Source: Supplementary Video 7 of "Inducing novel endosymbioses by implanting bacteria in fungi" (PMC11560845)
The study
The authors use fluidic force microscopy (FluidFM), a hollow probe under pressure, to inject bacteria into young hyphae (germlings) of the filamentous fungus Rhizopus microsporus, then follow both partners by microscopy.

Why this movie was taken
It records an injection of Mycetohabitans rhizoxinica, an endosymbiont of other R. microsporus strains, into strain NH (CBS 631.82), which naturally carries no endosymbiont. The bacteria carry cytosolic GFP. Grey is bright field; green is GFP, shown as either a 2D projection of a z-stack or a single z-section, with contrast adjusted. The movie is a montage of computer-screen recordings (software windows visible around the image), time-lapse images and z-stacks, so magnification, contrast and time step change between segments. The large dark shape at the start is the FluidFM probe. The cell wall was softened with enzymes beforehand; injected germlings are moved to recovery medium while attached to the probe. Time after injection is printed as hh:mm:ss in parts of the movie; frame interval not stated.

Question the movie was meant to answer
What happens to the germling and to the bacteria during and after injection?

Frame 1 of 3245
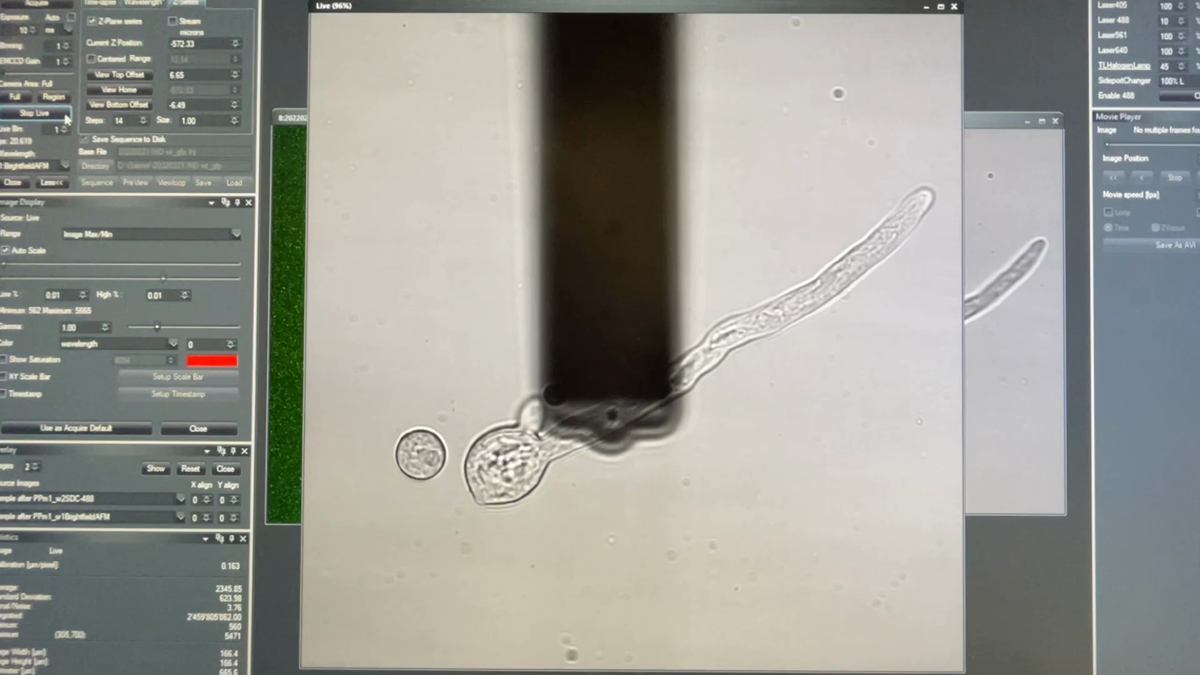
The system is a young germling of *Rhizopus microsporus* NH: a swollen spore that has sent out a germ tube, with an ungerminated or barely swollen spore beside it. Hyphae of this group are largely coenocytic, so nuclei and organelles share one continuous cytoplasm. Turgor presses that cytoplasm against a chitin- and chitosan-rich wall, and vesicles deliver new membrane and wall at the growing tip. In natural host strains, *Mycetohabitans* lives in this cytosol and passes into the spores. Strain NH carries no such partner, so injection bypasses the entry step and asks two things: can the fungus survive a breach of a turgid cell, and can the bacteria persist, spread and divide inside?

The germling looks intact. Granular cytoplasm fills the tube up to its rounded tip, the spore body holds coarse granules and probably vacuoles, and no cytoplasm is seen leaking out. A small rounded outgrowth where the spore meets the tube may be a second germ tube starting, or a bulge of the enzyme-softened wall. The probe lies over the tube close to the spore, but whether it has pierced the wall cannot be judged from this view. No GFP is shown on the germling in this bright-field view, so it says nothing yet about bacteria inside.

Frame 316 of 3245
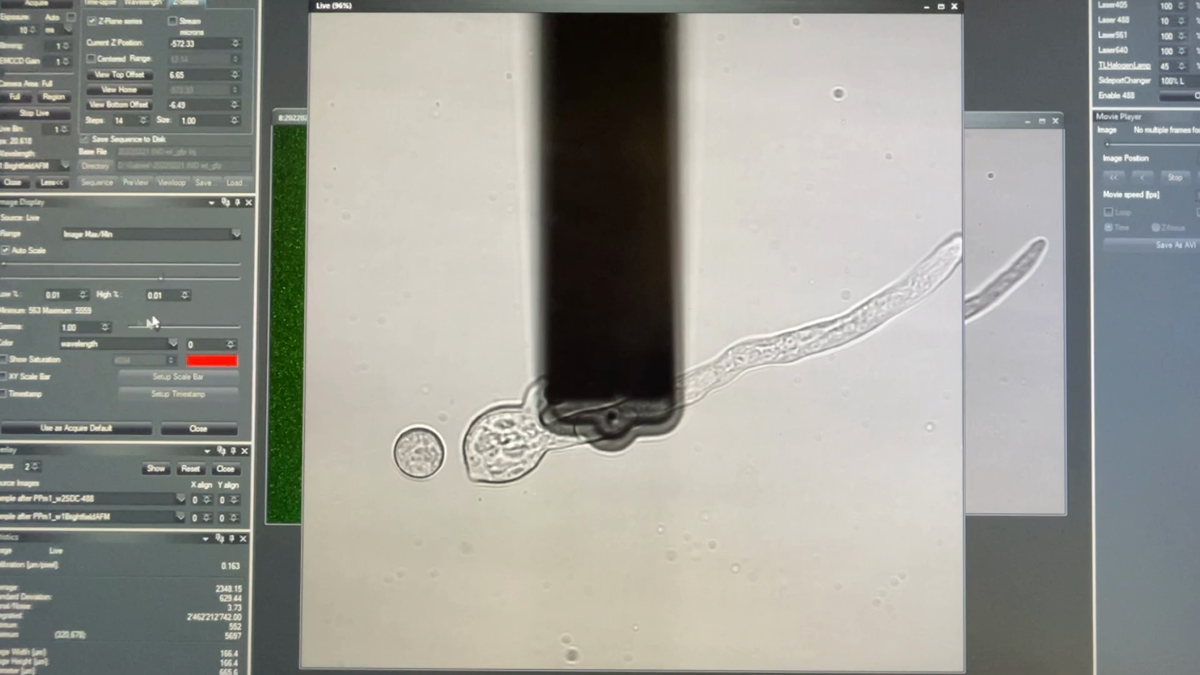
The germling is now taking the mechanical load of the injection, and it yields without bursting. Its free tube swings toward a shallower angle and the spore shifts with it. The visible tube stays about the same length, so this is the probe pushing or dragging a flexible cell, not tip growth. The move comes mainly in one step midway through the interval, and the germling then largely holds its new position.

Soon after, a rounded outline appears around the probe tip, then becomes fainter. It may be softened wall and membrane bulging around the tip, or a droplet of injected fluid or escaped cytoplasm; bright field cannot separate these. The tube keeps its width and granular contents, and no large plume of cytoplasm escapes, so the cell probably retains much of its turgor. Any wound is therefore small, or plugged by the probe itself. Piercing is likely but unproven, and without GFP bacterial delivery cannot be confirmed.

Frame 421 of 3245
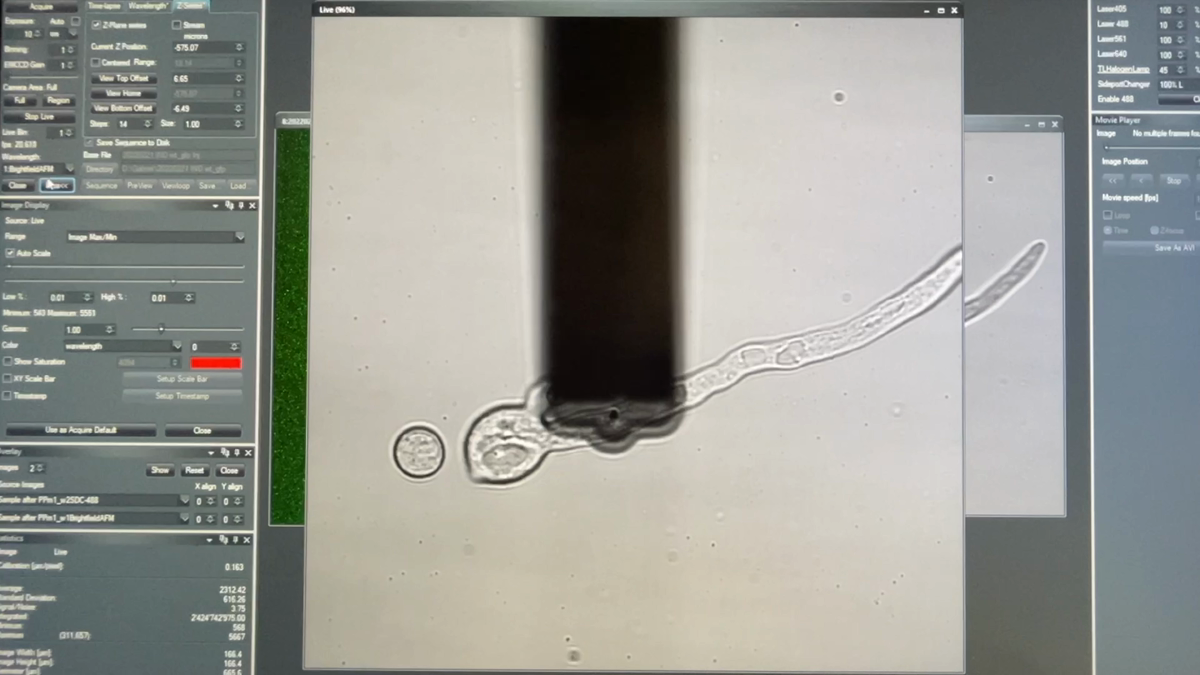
GFP-labelled *M. rhizoxinica* is now being delivered to the entry site. The view alternates between two focal depths: a single bright spot or tight cluster at the tip, overlapping the germling's faintly fluorescent outline, and about six separate bacteria higher in the probe shaft. Once the tip stays in focus, the cluster opens out: first two or three bacteria, then another appearing between them, so that three or four lie within the faint outline of the tube by the end, several micrometres apart. The focus barely changes during this spreading, so pressure-driven flow probably carries them into the cytoplasm, although some may still be in the aperture. The faint glow is probably fungal autofluorescence.

The germling's interior is also reorganising. Large, rounded, clear compartments, probably vacuoles, now occupy the tube just beyond the probe, and a large oval one is visible in the spore. Vacuoles may be fusing, swelling or being displaced by wounding and injected fluid, although a slight focus change may contribute. The tube keeps its width, with no obvious collapse.

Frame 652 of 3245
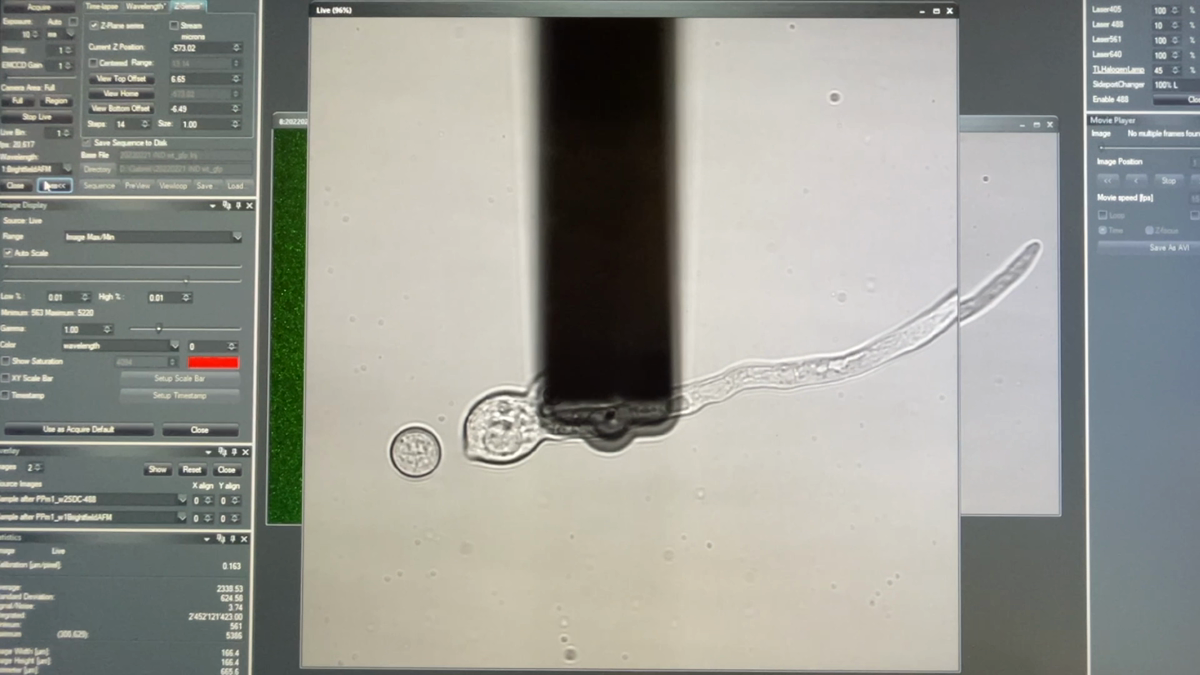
With injection pressure now set to zero, the germling's cytoplasm drifts slowly back toward the probe and spore. The two large vacuoles and a more distal clear compartment all shift that way in order, gradually even at 20x playback, and the focus looks steady through most of this drift, so the movement is probably real. The nearer vacuole can be followed until it reaches the probe's edge near the end, so it has probably slid back under the probe toward the wound; the second becomes indistinct once the focal plane changes.

Flow toward the wound fits turgor pushing cytoplasm into a low-pressure aperture or leak, but cytoskeleton-driven streaming could look the same. The spore also changes from a foamy interior to a few rounded compartments, suggesting vacuole remodelling, though focus may contribute. The tube near the probe looks straighter and slightly slimmer, so a modest turgor loss is possible. No plume escapes and the wall does not collapse, so the wound remains at least partly sealed. Without GFP, bacterial position is unresolved.

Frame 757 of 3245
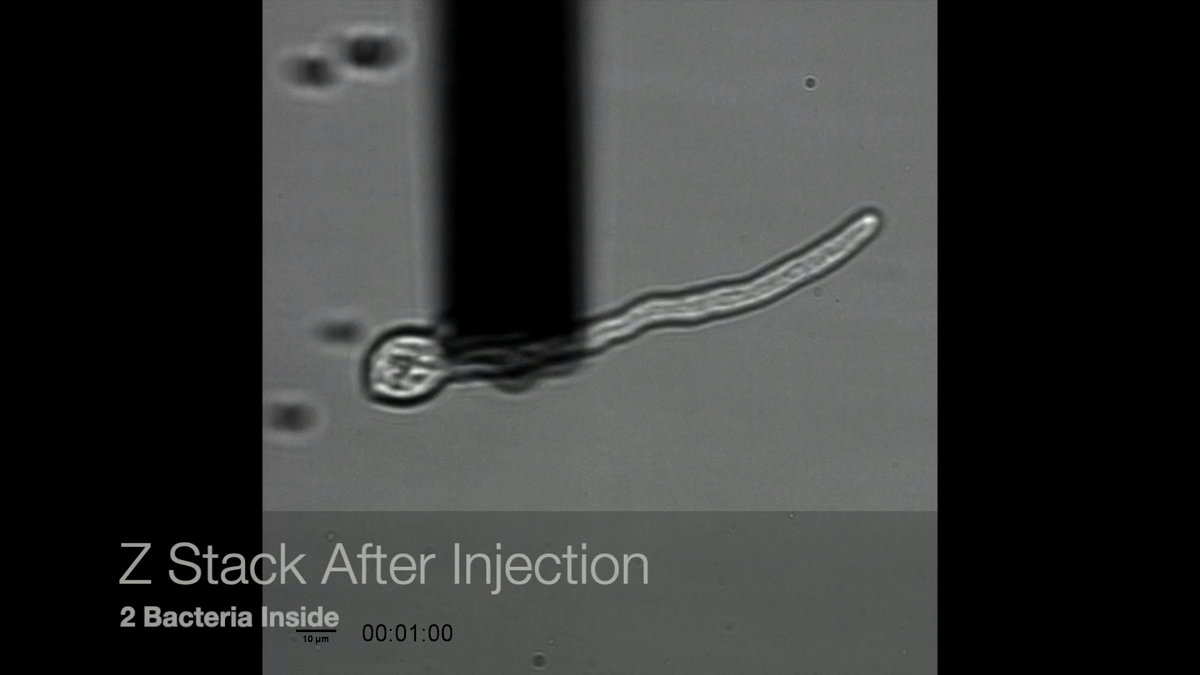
The germling now appears to hold two *M. rhizoxinica* cells, with the rest of the inoculum still in the probe. Three or four lay at the tip before pressure was set to zero; now two GFP-labelled bacteria lie in line with the tube beneath the probe and come into view in the same focal range as the faint hyphal outline. The others probably drew back into the channel with the returning cytoplasm, or had never left the aperture. Several bacteria appear off the hypha, along the shaft, at a different focal depth, so they are probably still in the channel. The pair reappears with nearly the same position and spacing after refocusing, so neither visible streaming nor backflow has carried it off. The authors' caption counts two bacteria inside, which supports delivery.

At 1 min after injection, germling and probe have shifted together and the neighbouring spore is no longer beside them, so the fungus is being carried on the probe. Its spore and tube keep their form, and no obvious plume escapes. Growth, survival and bacterial division remain untested.

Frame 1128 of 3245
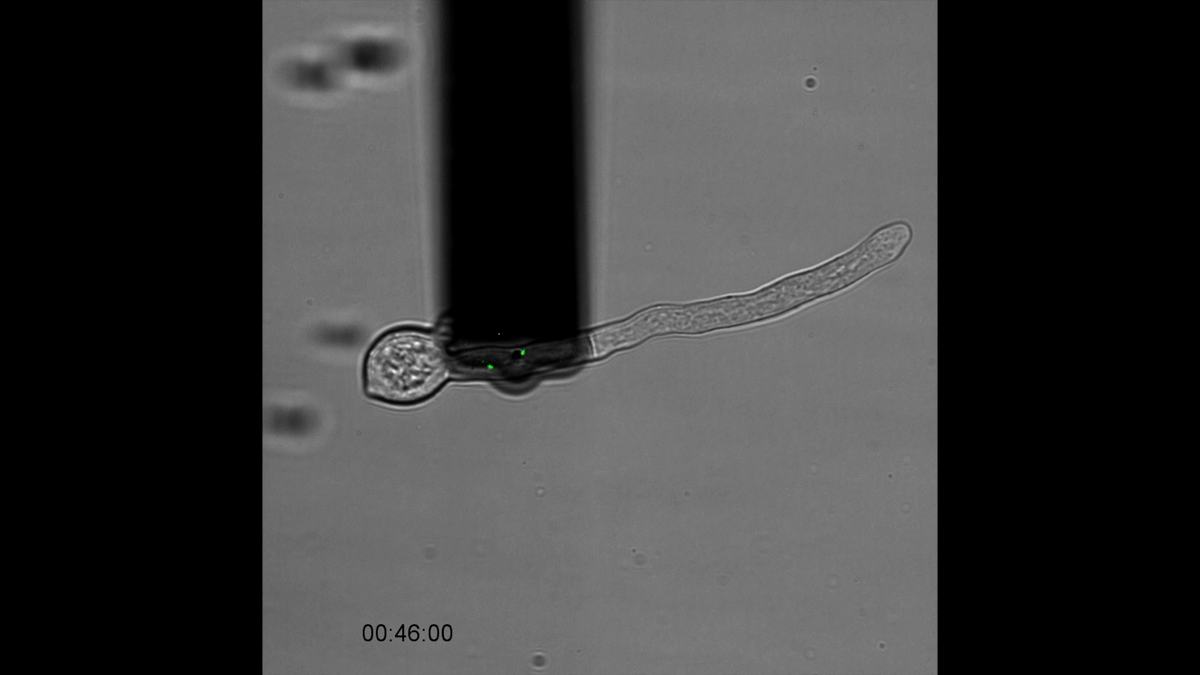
The germling first loses a little pressure, then re-inflates, walls off its wound and grows again. Between 1 and about 7 min the tube narrows slightly, to roughly 6 µm, its tip and spore draw in by 2-3 µm, and vacuoles crowd the spore and the stretch under the probe. This is probably a partial loss of turgor through the wound. From about 15 min the vacuoles give way to granular cytoplasm, and the tube widens again to about 7 µm by 46 min, although refocusing limits these small measurements.

A sharp line crosses the whole tube just beyond the probe from about 36 min and stays in place. It is probably a new cross-wall: mucoralean hyphae have few septa, but in related fungi they wall off damaged stretches. The tip barely moves until 31 min, then lies roughly 10 µm beyond its retracted position by 46 min, so polarised growth has probably resumed.

Two GFP-labelled *M. rhizoxinica* remain beneath the probe, on the spore side of the line. One stays fixed beside the probe aperture, probably lodged there. The other first approaches it to within about 4 µm, then moves off to about 12 µm and partly back. This back-and-forth agrees with the caption that only one is mobile, but does not show what moves it. A complete septum would cut both off from the growing tip. No bacterial division is evident.

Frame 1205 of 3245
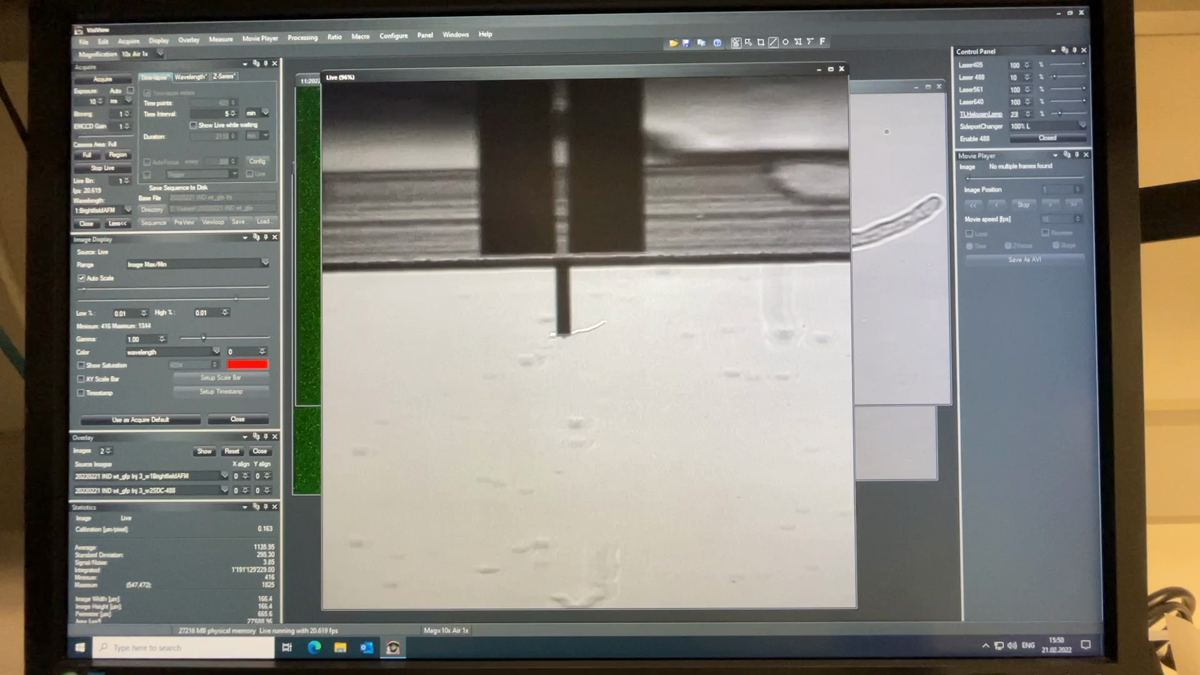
The germling is being separated from its neighbours while still attached to the probe, so that later growth can be traced to this one injected individual. At low magnification it stays at the probe tip with its spore on one side and its curved tube on the other. Blurred bodies away from it, probably uninjected spores and germlings on the dish floor, become sharper late in the interval while the germling stays visible. Either the probe is being lowered with the focus following it, or the focus alone has changed.

The hold is probably mechanical, with wall and membrane gripping the inserted tip, perhaps helped by adhesion. The attachment may also still plug the wound, so withdrawing the probe will be the real test of whether the fungus has sealed it.

The tube keeps its shape, with no obvious collapse. Growth, the possible septum and the two bacteria cannot be assessed at this scale without GFP.

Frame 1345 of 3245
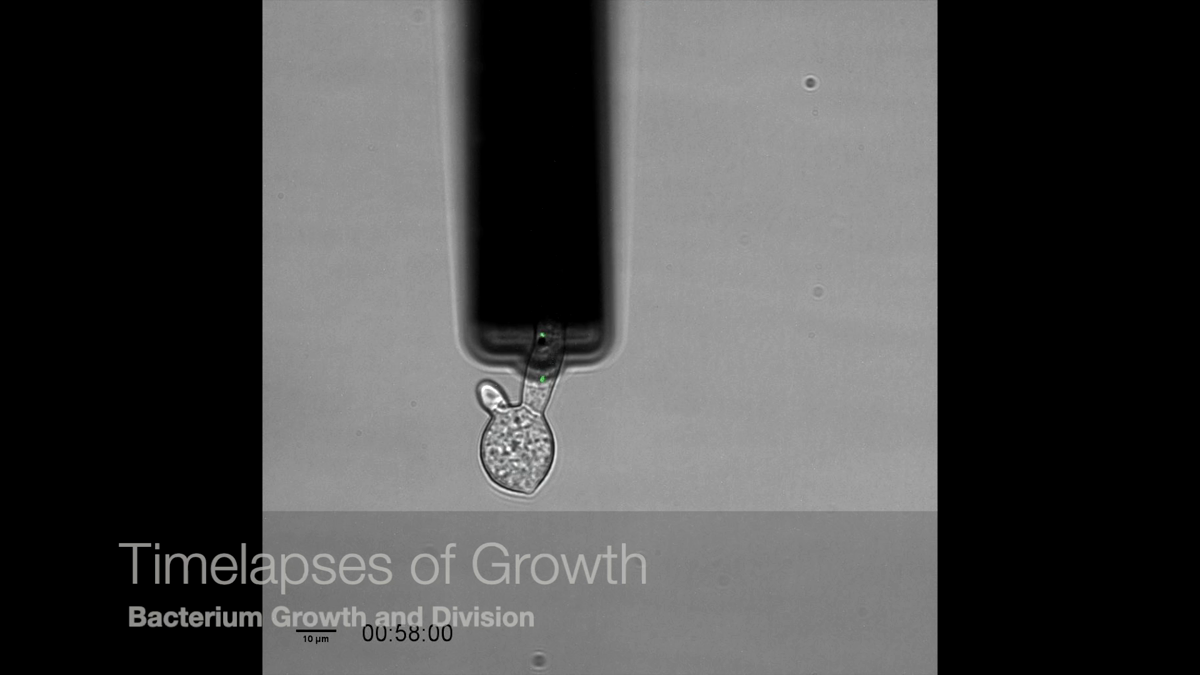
The germling has survived transfer, apparently into recovery medium, still gripped by the probe. It goes unseen while the live view is blank. When it reappears, the spore hangs off the probe's end and the tube runs back underneath, so the whole cell has swung round. Drag or surface tension at the air-liquid boundary probably turned it. The spore remains rounded and densely granular, with no visible collapse or leakage, so the wound has held through this stress.

At 58 min, two GFP-labelled *M. rhizoxinica* lie within the tube, about 11 µm apart, one still beside the probe aperture and one closer to the spore. The transfer has not flushed them out, which strengthens the case that they are inside. Two is still the number delivered, so division has not yet appeared.

A bright, curved line now spans the neck between spore and tube, where none was clear at 46 min. It may be a second cross-wall on the other side of the wound, or an edge of the spore wall seen from this new angle; a complete wall would enclose both bacteria in a short wounded compartment. The outgrowth beside the tube is now a distinct, elongated lobe, favouring a second germ tube over a wall bulge. The probe hides the distal tube, so its growth and the first line cannot be checked.

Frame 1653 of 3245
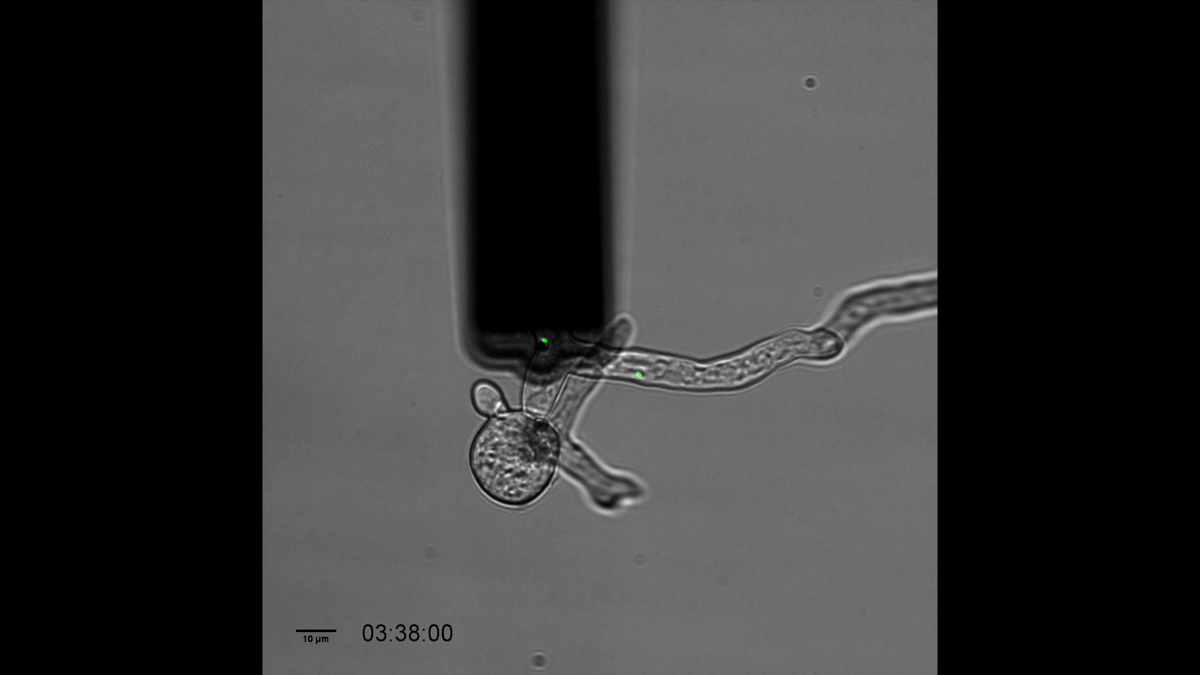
The injected germling has recovered enough to grow vigorously, and one *M. rhizoxinica* is travelling with the growth. The spore swells first: it widens from about 20 to 27 µm, its outline area grows by about half, and its pointed end rounds off. Water uptake and wall loosening would do this, so turgor is clearly restored. Until about 1 h 46 min there is little outward extension; by 2 h 18 min a bulge appears beside the injected tube, and by 2 h 58 min a hypha reaches about 55 µm beyond the probe. It leaves the field by 3 h 38 min, extending at roughly 1 µm/min or more. From about 3 h another outgrowth on the spore side forms diverging branches.

The mobile bacterium wanders a few micrometres each way near the neck until about 2 h 50 min, then enters the new hypha and lies about 20-25 µm along it, while the other stays fixed beside the aperture. The new hypha must therefore share cytoplasm with the injected compartment. Streaming toward the tip could carry it; in this same strain, however, the authors' companion recording shows *M. rhizoxinica* moving both ways and faster than the bulk flow, so transport on host motors is also possible. With two bacteria still visible, division is not evident.

The small lobe has barely grown, weakening my second-germ-tube reading; it may be arrested or a wall bulge.

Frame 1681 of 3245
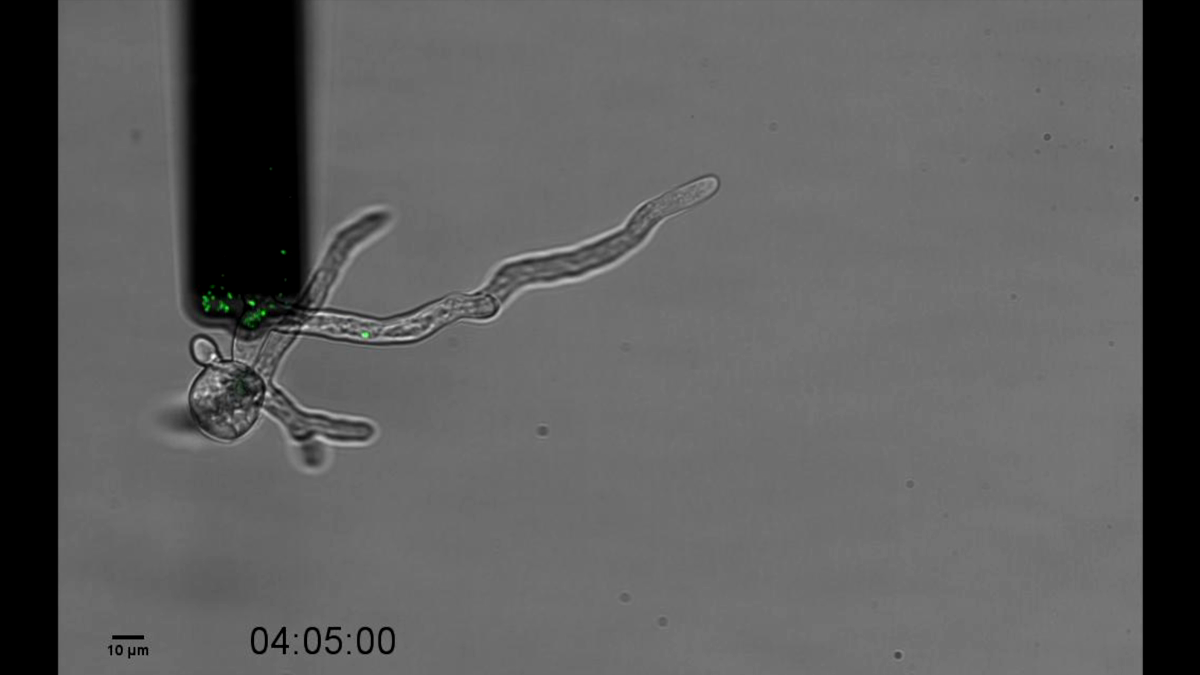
The germling is now growing fast at several tips, so turgor and vesicle supply to the tips have clearly recovered. Between 3 h 50 min and 4 h 05 min the main hypha gains about 27 µm, speeding up slightly from about 1.6 to 2 µm/min. A second hypha emerging near the spore gains about 20 µm, while a side branch adds less. A blurred dark shape that develops beside the spore may be a further outgrowth outside the focal plane. The small lobe stays arrested.

The bacterium in the main hypha moves roughly 9 µm forward in 10 min, then about 3 µm back. The reversal shows that it is not fixed to the advancing tip, which now lies more than 100 µm ahead. A change in cytoplasmic flow could reverse it, but so could switching between motors that run in opposite directions along host microtubules; positions taken every 5 min cannot separate them.

The many GFP-labelled bacteria now seen at the probe end appear together with a change of view, far too suddenly to be division. They are probably leftover inoculum revealed by projection or contrast; the bacterium left near the wound can no longer be distinguished.

